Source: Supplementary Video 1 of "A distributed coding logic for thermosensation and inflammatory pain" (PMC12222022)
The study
The authors image calcium in sensory neurons of the trigeminal ganglion in living, isoflurane-anaesthetised adult mice, match the cells to molecular classes afterwards, and ask how heat and touch on the cheek are encoded and what inflammation does to this.

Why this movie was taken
It compares the ganglion without applied stimuli before and after the inflammatory mediator prostaglandin E2 (PGE2) is injected under the cheek skin. The cheek is held at 30 °C throughout. Grey level is ΔF/F of the calcium indicator GCaMP (brighter when calcium rises), expressed in a subset of neurons; the neurons' molecular class is not shown. Widefield epifluorescence. Left panel, "Baseline"; right panel, "Inflammation" (after PGE2): the same cheek-responsive field, recorded at different times and shown side by side. Recordings in the study were made at 5 Hz; playback is 2.4 times real speed. No clock or scale bar; the exact genotype and time after injection are not stated for this movie.

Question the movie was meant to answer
What is the calcium activity of these neurons without applied stimulation, and does it differ between baseline and inflammation?

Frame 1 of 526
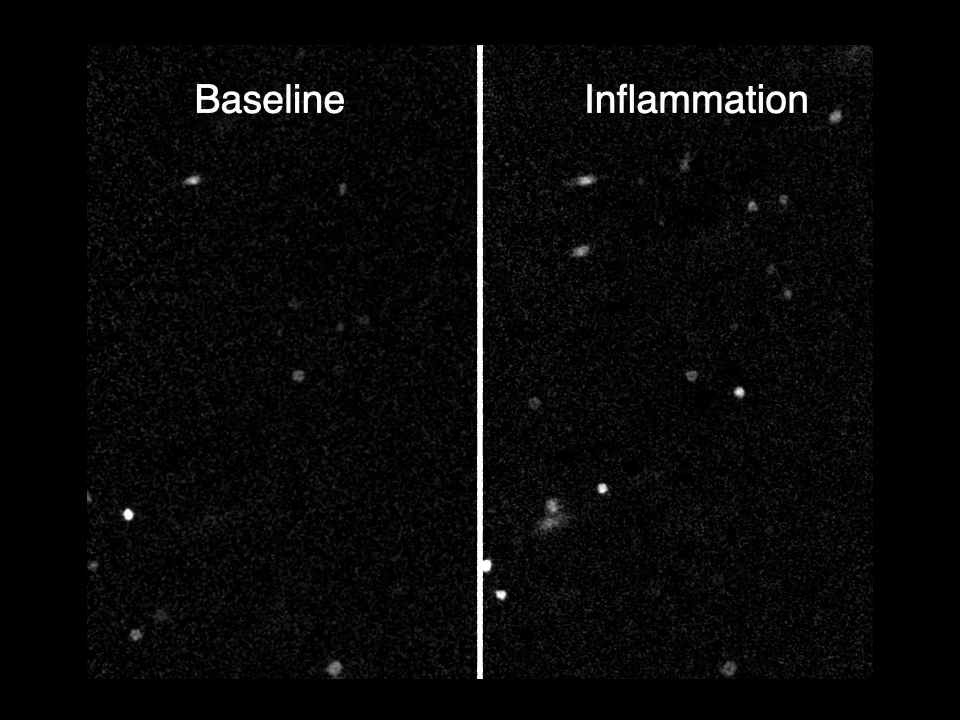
The movie shows cell bodies of trigeminal sensory neurons, each of which sends one axon branch to the face and another to the brainstem. Spikes set off at the skin endings also invade the soma and open voltage-gated calcium channels, so GCaMP in the ganglion reports firing that begins far away in the cheek. With the skin held at 30 °C and nothing touching it, most of these neurons should be quiet, though some thermosensory neurons can fire tonically at steady skin temperature. PGE2 is known from other work to act on EP receptors through both cAMP/PKA (PMC2063498) and EP1/PKC, the latter lowering the heat threshold of TRPV1 in expressing cells from about 41 to 31 °C (PMC1074353); the test here is whether sensitisation alone produces ongoing activity.

At baseline, calcium is raised in only about ten visible neurons, most weakly and one strongly. After PGE2, more neurons are lit and several are bright. Some cells match between panels: one at the field's edge is faint at baseline and intense in inflammation, while a mid-field neuron, its ring shape probably reflecting GCaMP excluded from the nucleus, is similarly dim in both. The strongest baseline cell is not lit in the inflamed snapshot. One frame cannot separate brief transients from sustained firing, and silent neurons are invisible in ΔF/F, so this is only a hint of increased activity.

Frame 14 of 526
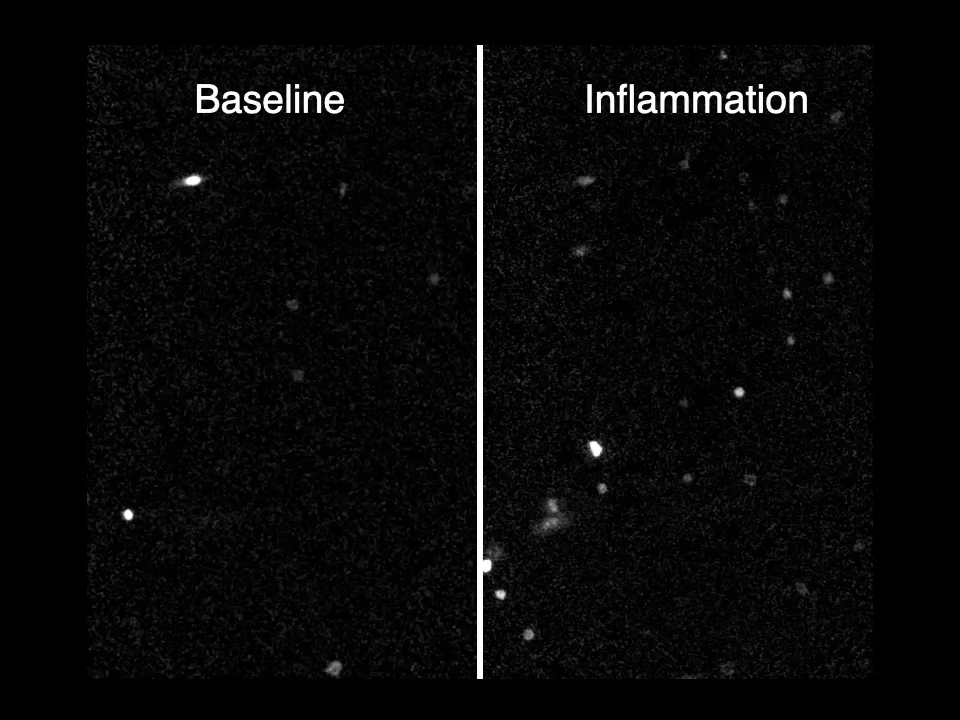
Individual sensory neurons are firing in separate bursts, each on its own schedule, in both conditions, but more of them take part after PGE2. In the inflamed ganglion, a previously silent neuron lights up and climbs to the strongest level within a few frames. Its neighbour dims steadily, as expected when spikes stop or slow and calcium is cleared, while another nearby cell rises and falls within the interval. Several others stay bright, which fits continued firing, though one second is no longer than calcium clearance itself takes here, and display saturation could hide fluctuations.

Baseline is not silent: one neuron brightens markedly and stays high, another peaks and subsides, and the strongest cell persists. The brightening neuron matches one that is fading after PGE2, and a cell that fades at baseline matches one switching on in inflammation, so some neurons are active in both states. This staggered timing argues against motion or a common stimulus. Probably each ending reaches spike threshold independently, and PGE2 makes this more likely, but the interval is only about a second long.

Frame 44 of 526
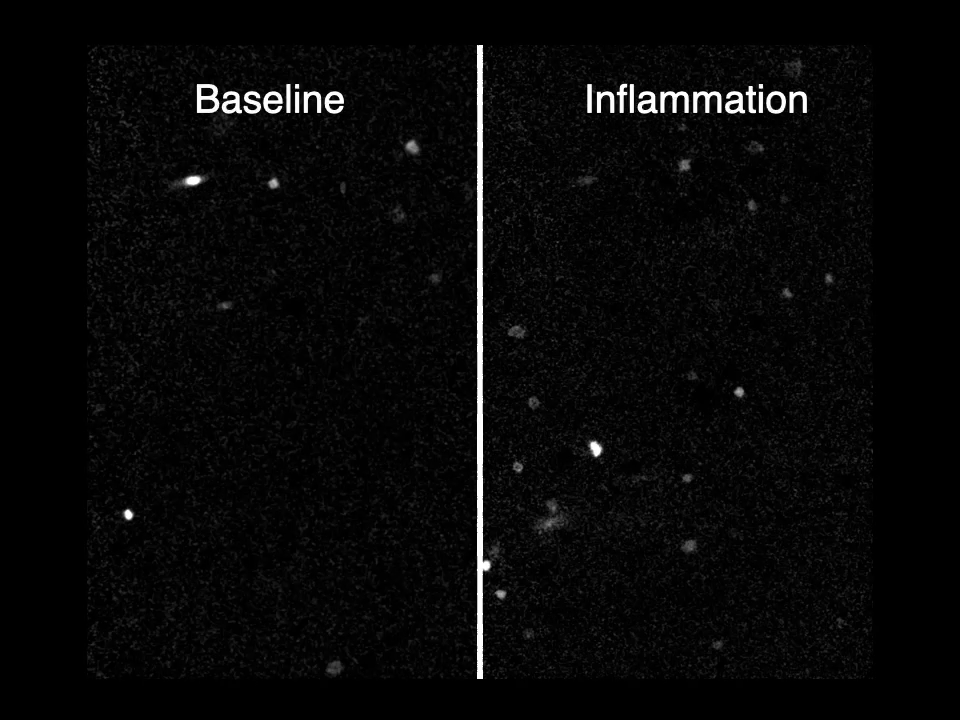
PGE2-treated neurons now separate into two firing patterns. A few, including the strongest mid-field neuron and the cell at the field's edge, hold calcium high throughout, as expected from steady firing. Others rise abruptly and sink gradually, probably after short spike bursts followed by slower calcium clearance and GCaMP unbinding. At least five dim or silent neurons light one after another, two of them ring-shaped. One that had dimmed fires again, and a faint streak beside it brightens and fades with it, possibly its own axon or a defocused neighbour.

Baseline also has two persistently bright neurons, and the cell at the lower edge fades, recovers, then fades again, so intermittent firing does not require PGE2. Four baseline neurons appear almost together at the end, which may be chance but weakens my earlier argument against a shared trigger. Two transiently active baseline cells match neurons that light after PGE2, so inflammation partly acts on already excitable cells while also bringing in others.

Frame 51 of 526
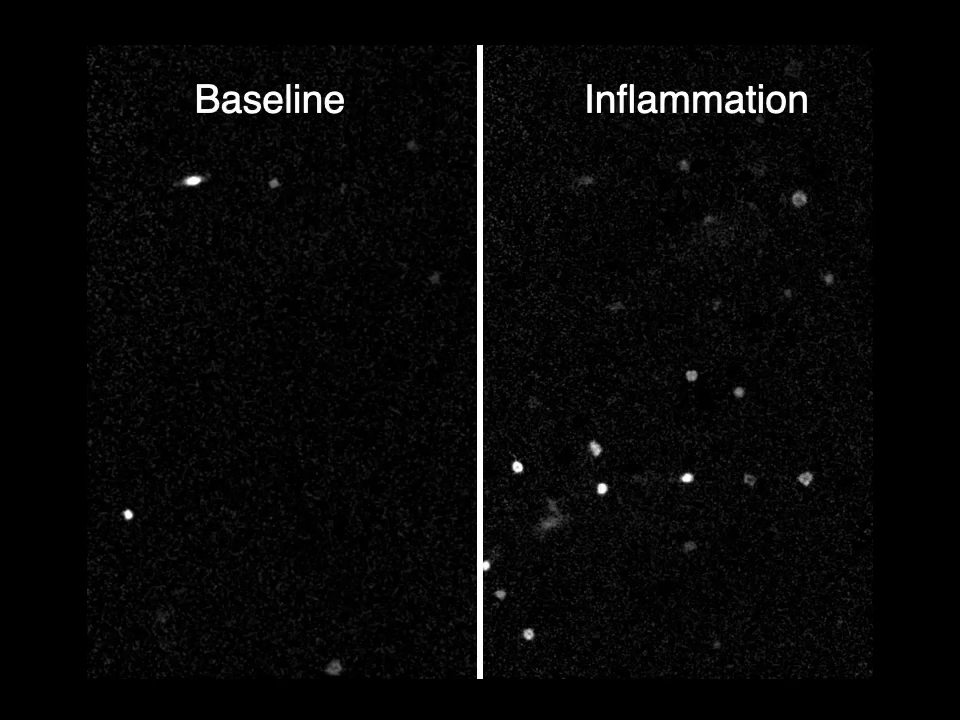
PGE2-treated neurons now fire in a dense cluster of new bursts: in little more than half a second, about eight silent or dim cells raise their calcium. The order is staggered. A neuron near the lower edge jumps first, then a ring-shaped cell and a silent neuron become intense while fainter cells appear, and finally another mid-field neuron brightens sharply. Steep onsets fit spike bursts arriving from the cheek. Several cells start together, so a shared input such as slight skin movement is possible, but chance overlap in a very active population could do the same. In inflamed dorsal root ganglia, coupling through satellite glia can co-activate adjacent neurons; these cells are mostly scattered, making that less likely.

The formerly strongest mid-field neuron dims, so I was wrong to class it as steady; it probably fires long bursts.

At baseline, most of the cells that appeared together fade, while two neurons stay bright and the lower-edge cell briefly strengthens. Sustained firing is thus present without PGE2, but new bursts are far rarer.

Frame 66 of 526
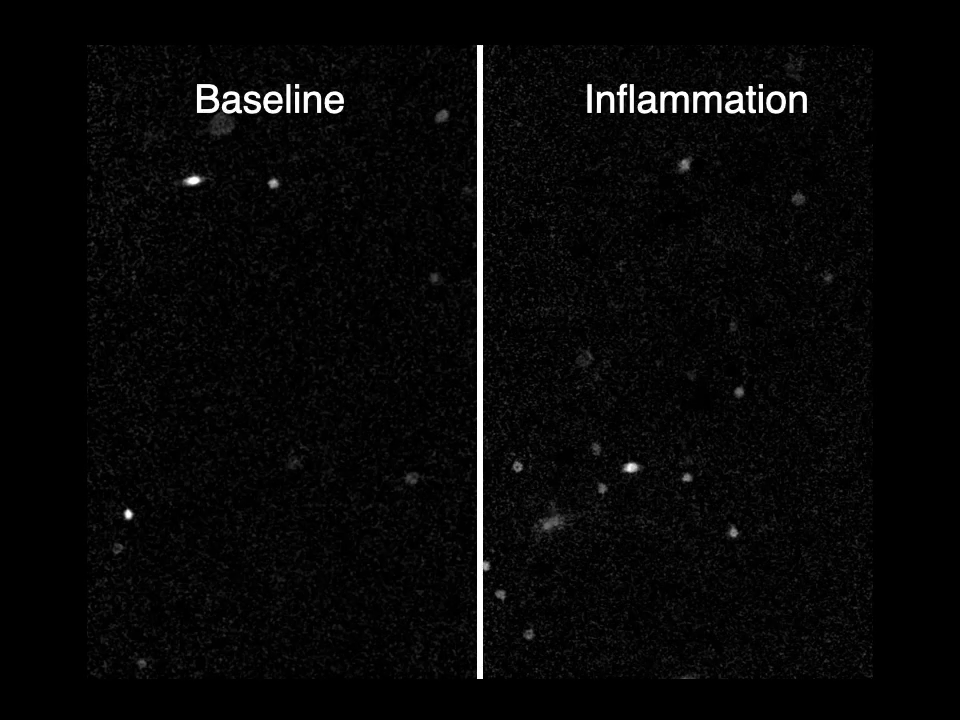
The burst of activity in the PGE2-treated ganglion is subsiding. Most neurons that were bright, including the ring-shaped cells, dim gradually rather than switching off, and some nearly vanish. This fits calcium clearance and GCaMP unbinding after spikes stop or slow. Their parallel decline keeps a brief shared input possible, but recruitment continues out of step: an elongated neuron lights and fades, a silent mid-field cell appears and climbs to become the strongest, and another lights last below it. One neighbour barely changes, probably because it keeps firing. The field-edge neuron I called steady also weakens.

At baseline, the two brightest neurons persist and their smaller neighbour nearly disappears, then returns. A silent cell rises abruptly and fades; its position matches a ring-shaped neuron from the inflamed cluster, again suggesting that PGE2 acts partly on already excitable neurons. Several weak baseline cells then appear together, so my "far rarer" contrast does not hold here: onsets are similarly frequent, though mostly weaker, and the number of active cells fluctuates in both states.

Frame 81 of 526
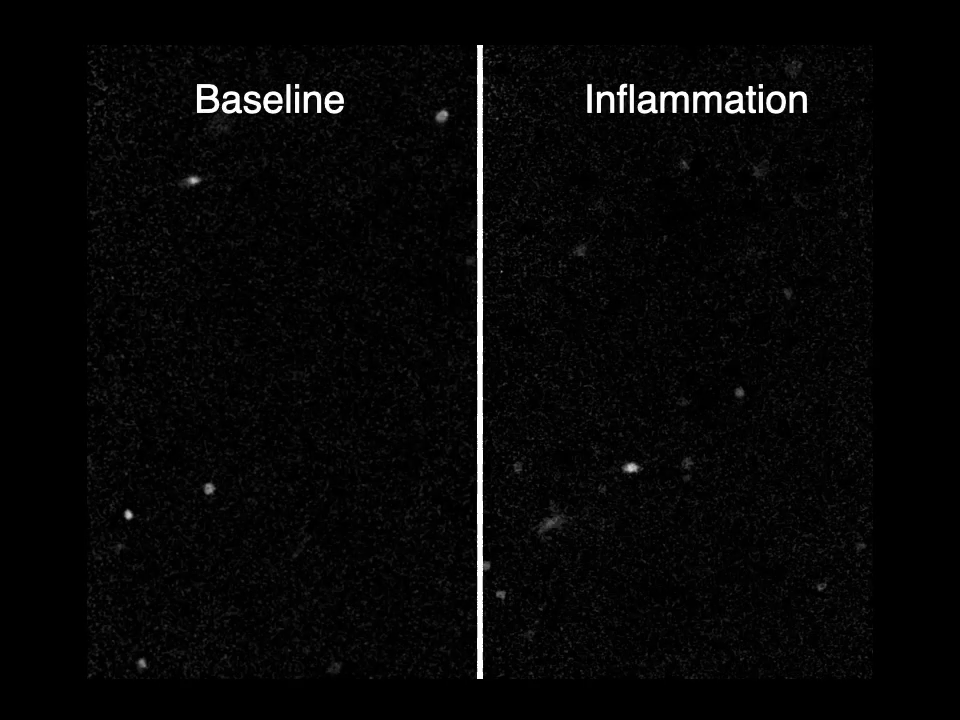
The PGE2-treated ganglion is in a lull: calcium clears from most neurons that had fired together, and few strong bursts replace them. The strongest mid-field neuron brightens further, holds a plateau, then dims, as expected from a long burst that slows. The ring-shaped cell and its neighbours sink gradually, while one neuron to their side hardly changes and probably keeps firing. An elongated neuron lights and fades within about a second, and several scattered cells then appear weakly.

Baseline neurons turn over too. Three weak cells rise almost together and decline, then two others, one of them previously faint, rise sharply and stay lit. One of these matches a neuron fading after PGE2, so it is active in both states. The brightest baseline neuron, which I treated as persistent, clearly dims.

For this second or so, strong onsets are no commoner after PGE2, so any effect must be judged over longer periods, not single bursts.

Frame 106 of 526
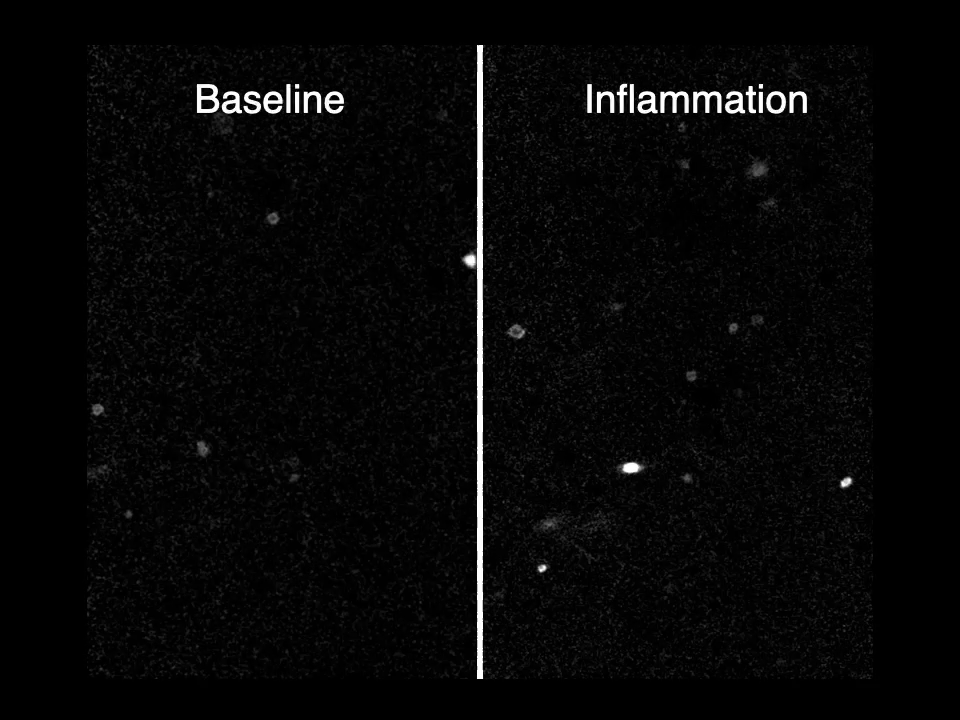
Firing at baseline thins to a few weak bursts, while the PGE2-treated ganglion, also less busy than before, keeps at least one neuron strongly active. The bright baseline neurons sink gradually; a ring-shaped cell and a few others fire briefly as they fade, then a silent neuron at the field's edge rises steeply and several weaker ones follow. The baseline firing I called sustained was therefore probably long bursts too.

After PGE2, the strongest mid-field neuron dims, then jumps back to a higher level and holds it, so it bursts repeatedly with short pauses. A silent neighbour lights abruptly and decays over about a second and a half, as expected from a brief burst followed by calcium clearance, while a small cell below climbs and stays lit. A ring-shaped neuron, a strong one near the edge and several weak ones then start almost together, so a shared trigger remains possible, though not established.

The brief-burst neuron and one late weak cell match cells weakly active at baseline, supporting PGE2 boosting already excitable neurons. The clearest difference here is more cells active at once after PGE2, not a silent baseline.

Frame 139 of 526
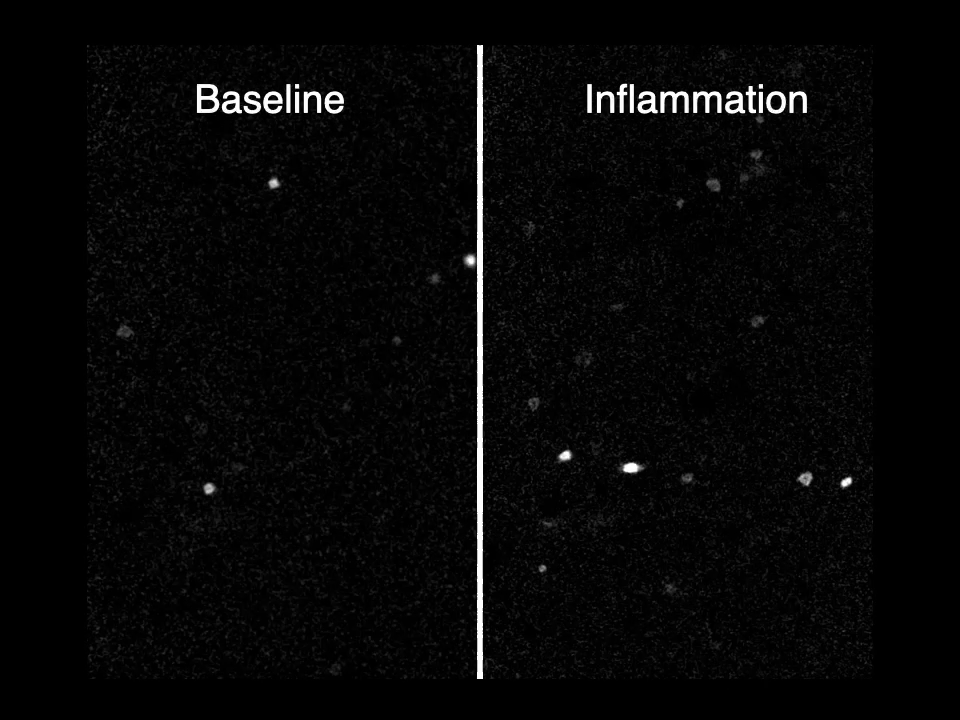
PGE2-treated neurons combine prolonged firing in a few cells with a relay of brief bursts in others. The strongest mid-field neuron and the one near the field's edge stay bright throughout these two and a half seconds, although saturation could hide pauses. Around them, a silent neuron lights abruptly and decays, then several more follow out of step. The ring-shaped cell dims, fires again and sinks, and two intense onsets come last. This scatter favours independent spike initiation at separate endings over a shared trigger here.

Baseline turns over more sparsely. Its edge neuron fades and then recovers, a lower-edge cell holds calcium up for about two seconds before clearing it, and several other cells, some of them strong, light later. Two of these match neurons active after PGE2: the ring-shaped cell, which bursts in both states, and the strongest inflamed neuron, which at baseline gives only a brief, moderate transient. This direct pairing fits PGE2 prolonging firing in an already excitable neuron, probably by lowering its ending's threshold, though spontaneous variation between recordings remains possible.

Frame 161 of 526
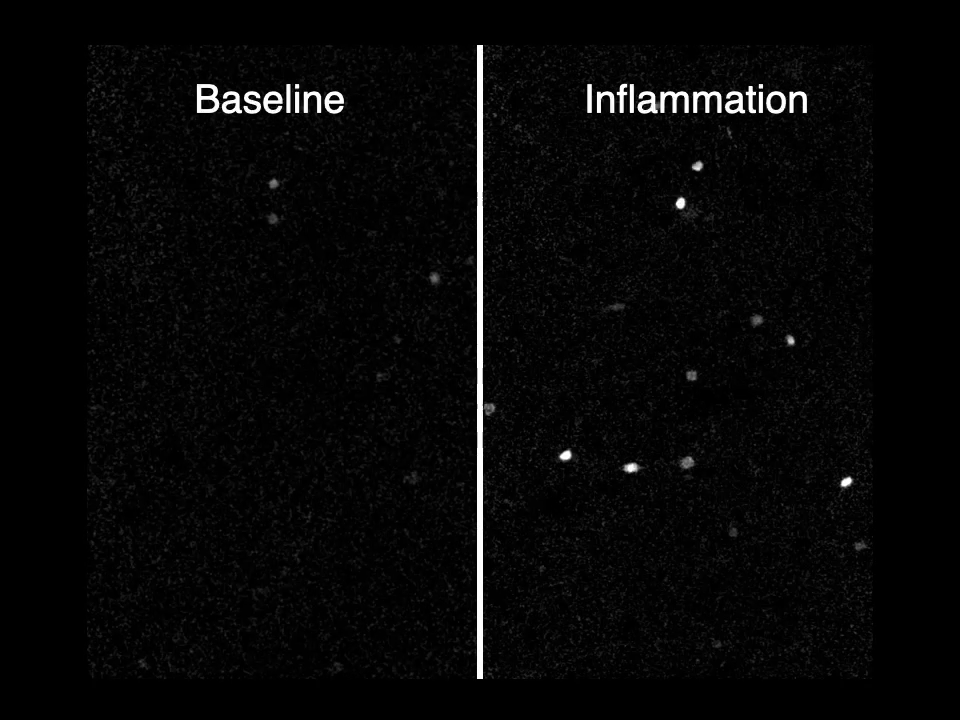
PGE2-treated neurons keep both firing modes going while baseline activity thins out. Two adjacent mid-field neurons and the field-edge neuron hold calcium high throughout, as expected from prolonged firing, and none of the three is bright at its matching baseline position. The ring-shaped cell peaks, then clears its calcium over about two seconds, consistent with a burst that ended. Another neuron jumps from near silence, sags, then jumps again as a neighbour lights, so it bursts repeatedly before clearance is complete. Further neurons join out of step.

Baseline neurons show the opposite balance: the edge, lower-edge and upper-field cells that were strong all decline, and the replacements are weak.

Two more pairings help. The ring-shaped cell fires only weakly at baseline. A small neuron that gives a weak, brief baseline transient climbs higher and lasts longer after PGE2. Both fit stronger or longer bursts in already excitable neurons, probably from sensitised endings, but ΔF/F cannot count spikes and single bursts vary.

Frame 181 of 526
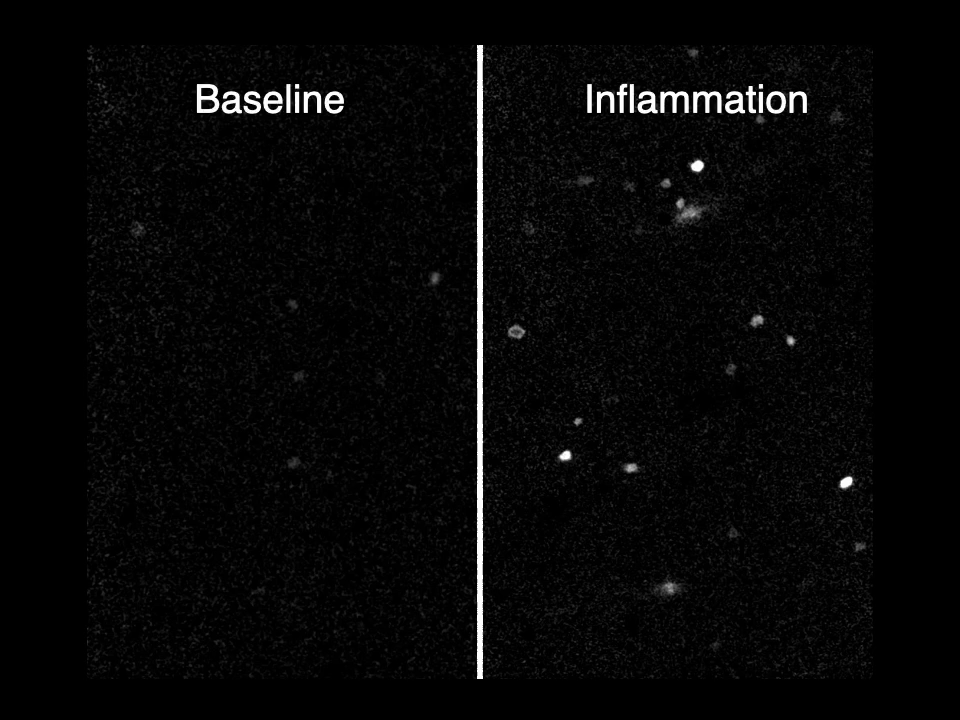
PGE2-treated neurons keep a small set firing for long periods while other cells take turns around them. The upper neuron climbs and holds as its adjacent neighbour dims, so these two are independent rather than coupled. A diffuse patch beside them, probably a deeper, defocused neuron, strengthens as that neighbour fades. The mid-field and field-edge neurons stay bright, while three others slowly clear calcium, one of which then fires again. A small cell rises over several frames and falls, and a large ring-shaped neuron lights last.

At baseline, the edge neuron goes quiet and resumes, and weak cells relay around it. At least four baseline cells match neurons active after PGE2 in this interval, and most reach similarly modest levels in both states. My boosting explanation is therefore not general: some excitable neurons look little changed. The clearer difference is the prolonged, intense firing, which has no bright baseline counterpart here, so PGE2 probably sensitises some endings far more than others.

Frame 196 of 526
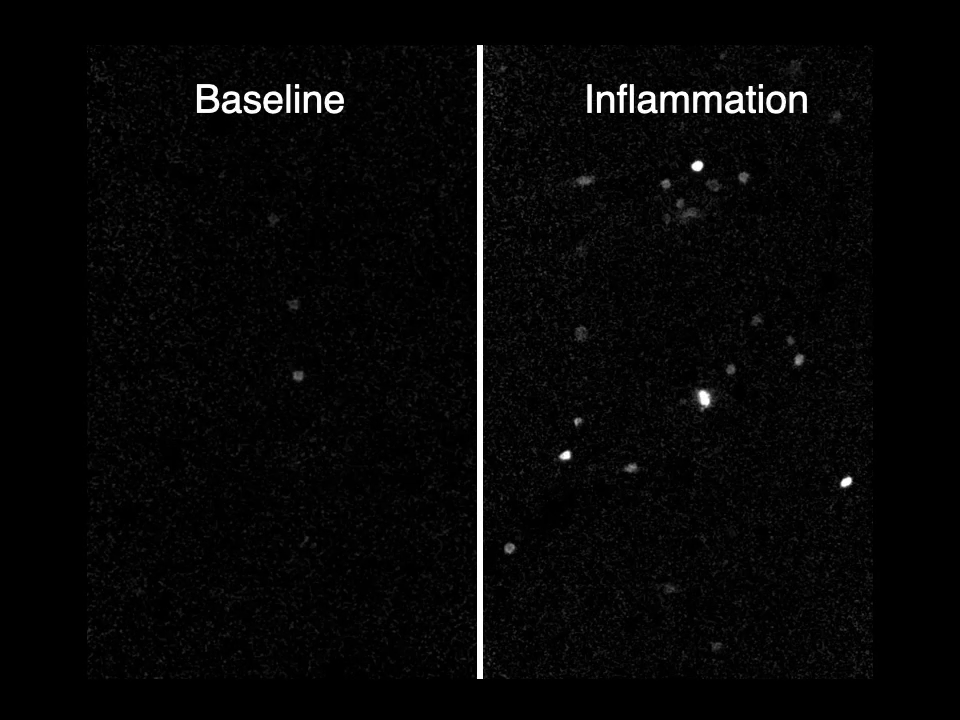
PGE2-treated neurons keep recruiting new bursts on top of prolonged firing in a few cells, while the baseline population briefly falls almost silent. After PGE2, a silent mid-field neuron brightens in steps until it is among the brightest cells, as expected when spikes arrive faster than calcium is cleared. The small ring-shaped neuron beside it rises first and is already fading during this climb, so the two do not share one burst. A larger neuron nearby lights weakly and declines, several scattered cells join late, and the large ring-shaped neuron clears its calcium. The upper, mid-field and field-edge neurons stay bright throughout.

At baseline, the previous weak cells nearly vanish together, then a few others fire weakly in turn. One of these matches a similarly faint neuron after PGE2, again arguing against uniform boosting. The climbing neuron has no visible baseline counterpart here, so recruitment of otherwise quiet neurons by sensitised endings is plausible, although such a short interval cannot show that it never fires at baseline.

